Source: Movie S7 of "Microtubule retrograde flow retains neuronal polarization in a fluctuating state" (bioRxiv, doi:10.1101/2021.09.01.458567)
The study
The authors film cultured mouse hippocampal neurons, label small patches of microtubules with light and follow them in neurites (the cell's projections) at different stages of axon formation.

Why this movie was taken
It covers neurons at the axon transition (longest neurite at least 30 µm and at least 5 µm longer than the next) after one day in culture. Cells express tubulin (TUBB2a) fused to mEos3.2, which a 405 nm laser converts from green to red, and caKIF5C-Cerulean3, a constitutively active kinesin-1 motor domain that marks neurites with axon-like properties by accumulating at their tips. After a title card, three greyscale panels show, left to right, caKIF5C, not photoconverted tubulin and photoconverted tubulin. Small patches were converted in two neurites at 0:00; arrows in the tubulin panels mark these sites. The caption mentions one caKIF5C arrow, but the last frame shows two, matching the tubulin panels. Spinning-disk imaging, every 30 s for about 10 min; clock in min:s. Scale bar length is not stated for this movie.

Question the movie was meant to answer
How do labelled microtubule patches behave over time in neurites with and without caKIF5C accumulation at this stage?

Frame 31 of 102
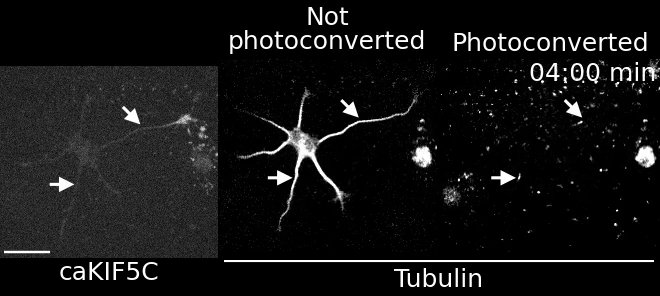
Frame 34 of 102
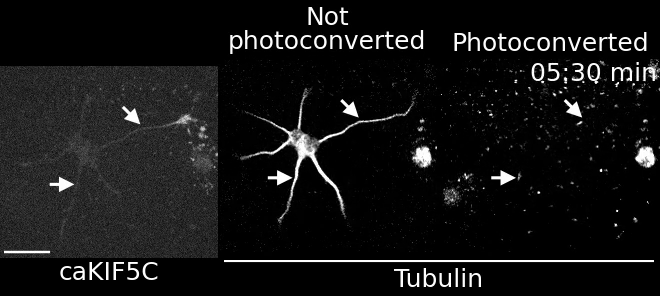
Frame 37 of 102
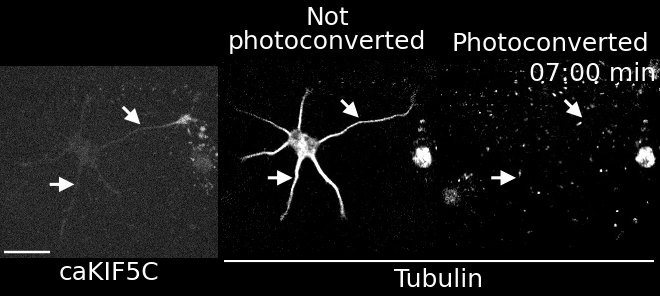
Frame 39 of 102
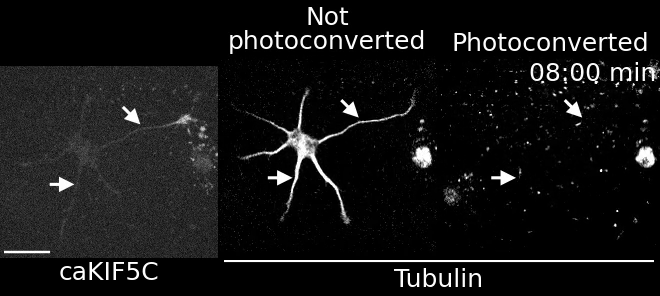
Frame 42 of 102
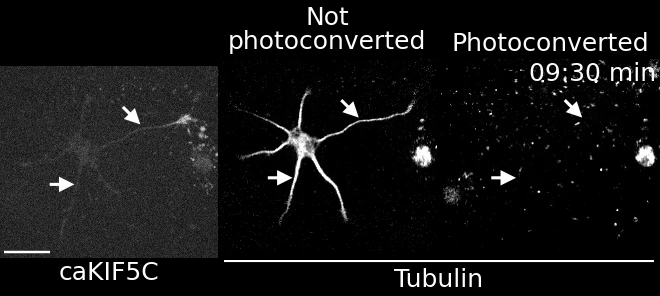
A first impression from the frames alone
Microtubule flow in two neurites of one cell falls out of step, then resumes in both. Seen: both patches had moved about equally toward the cell body by 5:30. The caKIF5C-poor patch then advanced about 0.08 of the scale bar by 7:00 while the caKIF5C-rich patch barely moved. From 7:00 to 8:00 both moved by similar amounts. Inference: each neurite can gate its own flow, for example by local anchoring or motor bouts, instead of following one pull shared by the cell. Single steps are close to the noise, so the 90 s divergence is firmer than any claim of rhythm. Frames 63 to 68 replay the same data.

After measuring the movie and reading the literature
Microtubule drift briefly differs between two neurites
In one young neuron the labelled microtubules in one projection moved about 1 µm per minute towards the cell body for 90 seconds while those in another barely moved, but one cell cannot show that each projection controls its own flow.

What cannot be shown comes first. This is one cell with one patch per neurite, and the file is a single 21-frame series played three times. It cannot test whether each neurite gates its own flow, and the strongest statistical statement is that constant flow is disfavoured, not excluded.

Microtubules in young neurites drift as an array towards the cell body. The first reader saw two patches fall out of step between 5:30 and 7:00. After removing a vertical drift of up to 1.5 px, the caKIF5C-poor patch advanced 3.6 px and the caKIF5C-rich patch 0.4 px, about 1.05 and 0.13 µm/min if the bar is 20 µm. The gap is positive in 5 of 5 readouts, from 1.9 to 3.2 px. By rear edge and peak, however, the rich patch moved 1.2 px.

Is this more than noise? With white noise matched to each track, p is 0.002 for the centroid but 0.079 and 0.25 for the rear and front edges. Noise correlated in time would give 0.10 or more at rho 0.5. Specks filtered for jumps never reached the gap, but unfiltered ones did in 374 of 1624 pairs. On inspection one jumping speck was the patch itself and the others looked like merged or changing spots. Filtered specks scaled to patch noise reach it in 3.8% of pairs.

The reader's account needs one change. Both patches had moved about equally by 5:30, but their centroids had also slowed together from 3:30. The poor one then moved first, so "resumes in both" is inaccurate. Whether the slowing was shared is undecided: slow windows overlap as often as chance in 4 of 5 readouts.

A pull on the poor neurite by its shortening is a live rival. Its tip retreats by 11-13 px, and patch advance correlates best with tip retreat one minute earlier (r 0.52, best of nine lags).

Unequal timing appears in 1 of 3 usable other movies: in S1 one patch waits about 4 min, which Fig. 1C also shows. The staggered restart repeats in none.

The paper shows this cell at three times and plots averages, and its Methods mention brief slowdowns in single neurites. Burute et al. report neurite-specific mobility and occasional reversals. What remains is a short example of a known kind. Many cells, several patches per neurite and 5 s sampling would be needed to test pause timing.

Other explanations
1. Constant flow plus noise or patch deformation (about 20%). For: correlated-noise p 0.10-0.25 at rho 0.5-0.7, front-edge p 0.25; LO patch dim and mottled at 5:00-6:30. Against: centroid p 0.002, rescaled specks 3.8%.

2. Shared force meeting different load or slack (about 15%). For: both centroids slow at 3:30-5:30; LO neurite kinked at 5:00-7:00 and straight by 10:00. Against: pause overlap is no more than chance in 4 of 5 readouts. Not excluded.

3. Shortening of the LO neurite (about 14%). For: its tip retreats about 11-13 px, and 90 s patch advance correlates best with tip retreat 1 min earlier, r 0.52 centroid and 0.56 rear edge. In Fig. S2C most of the fastest neurites shortened. Against: the lag is the best of nine on overlapping windows, same-time correlation is 0.21 and 0.04, and the tip trace jumps by several px.

4. Stage drift or replay artefact (about 1%). Against: drift measured and removed, replays identical.

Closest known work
Nearest: PMC9635826, Burute et al. (opened by keyword passages). Rat hippocampal neurons: flow mostly retrograde in stage 2 with "occasional reversals in a subset of neurites", and polarization depends on mobility differences between neurites. Same: unsteady, neurite-specific flow. Left as new: only a 90 s example of two neurites in different phases, in 1 cell.

PMC9635824 (opened by keyword passages): published version of the source. Same flow and caKIF5C comparison, averages per neurite; no minute-scale timing between neurites in the passages read.

PMC13538037 (opened by keyword passages): soma-driven actomyosin oscillation retracts neurites; a shared-pull model, without paired tubulin patches in the passages read.

PMC5544698 (opened by keyword passages): bulk microtubule motion tied to growth or retraction in chick and Aplysia; bears on rival 3.

PMC4805541 (not opened, abstract): fluctuating neurites and actin waves.

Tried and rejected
My first version called the observation confirmed, quoted "no static speck pair" and stressed overlapping stalls. Withdrawn: the speck result depended on a filter (0 of 1200 with it, 374 of 1624 without; outliers inspected), and overlap is at chance. Replays as repeats: rejected. Drift as the cause: rejected. Registration on soma or neurites gave inconsistent shifts, and a synthetic 0.1 px shift came back as 0.073, so specks were used. First trackers for S1, S3, S6 failed and were replaced; large divergences at the first steps of S3 and S6 there look like arrow masking and are not counted. Rhythm: not testable in 10 min.

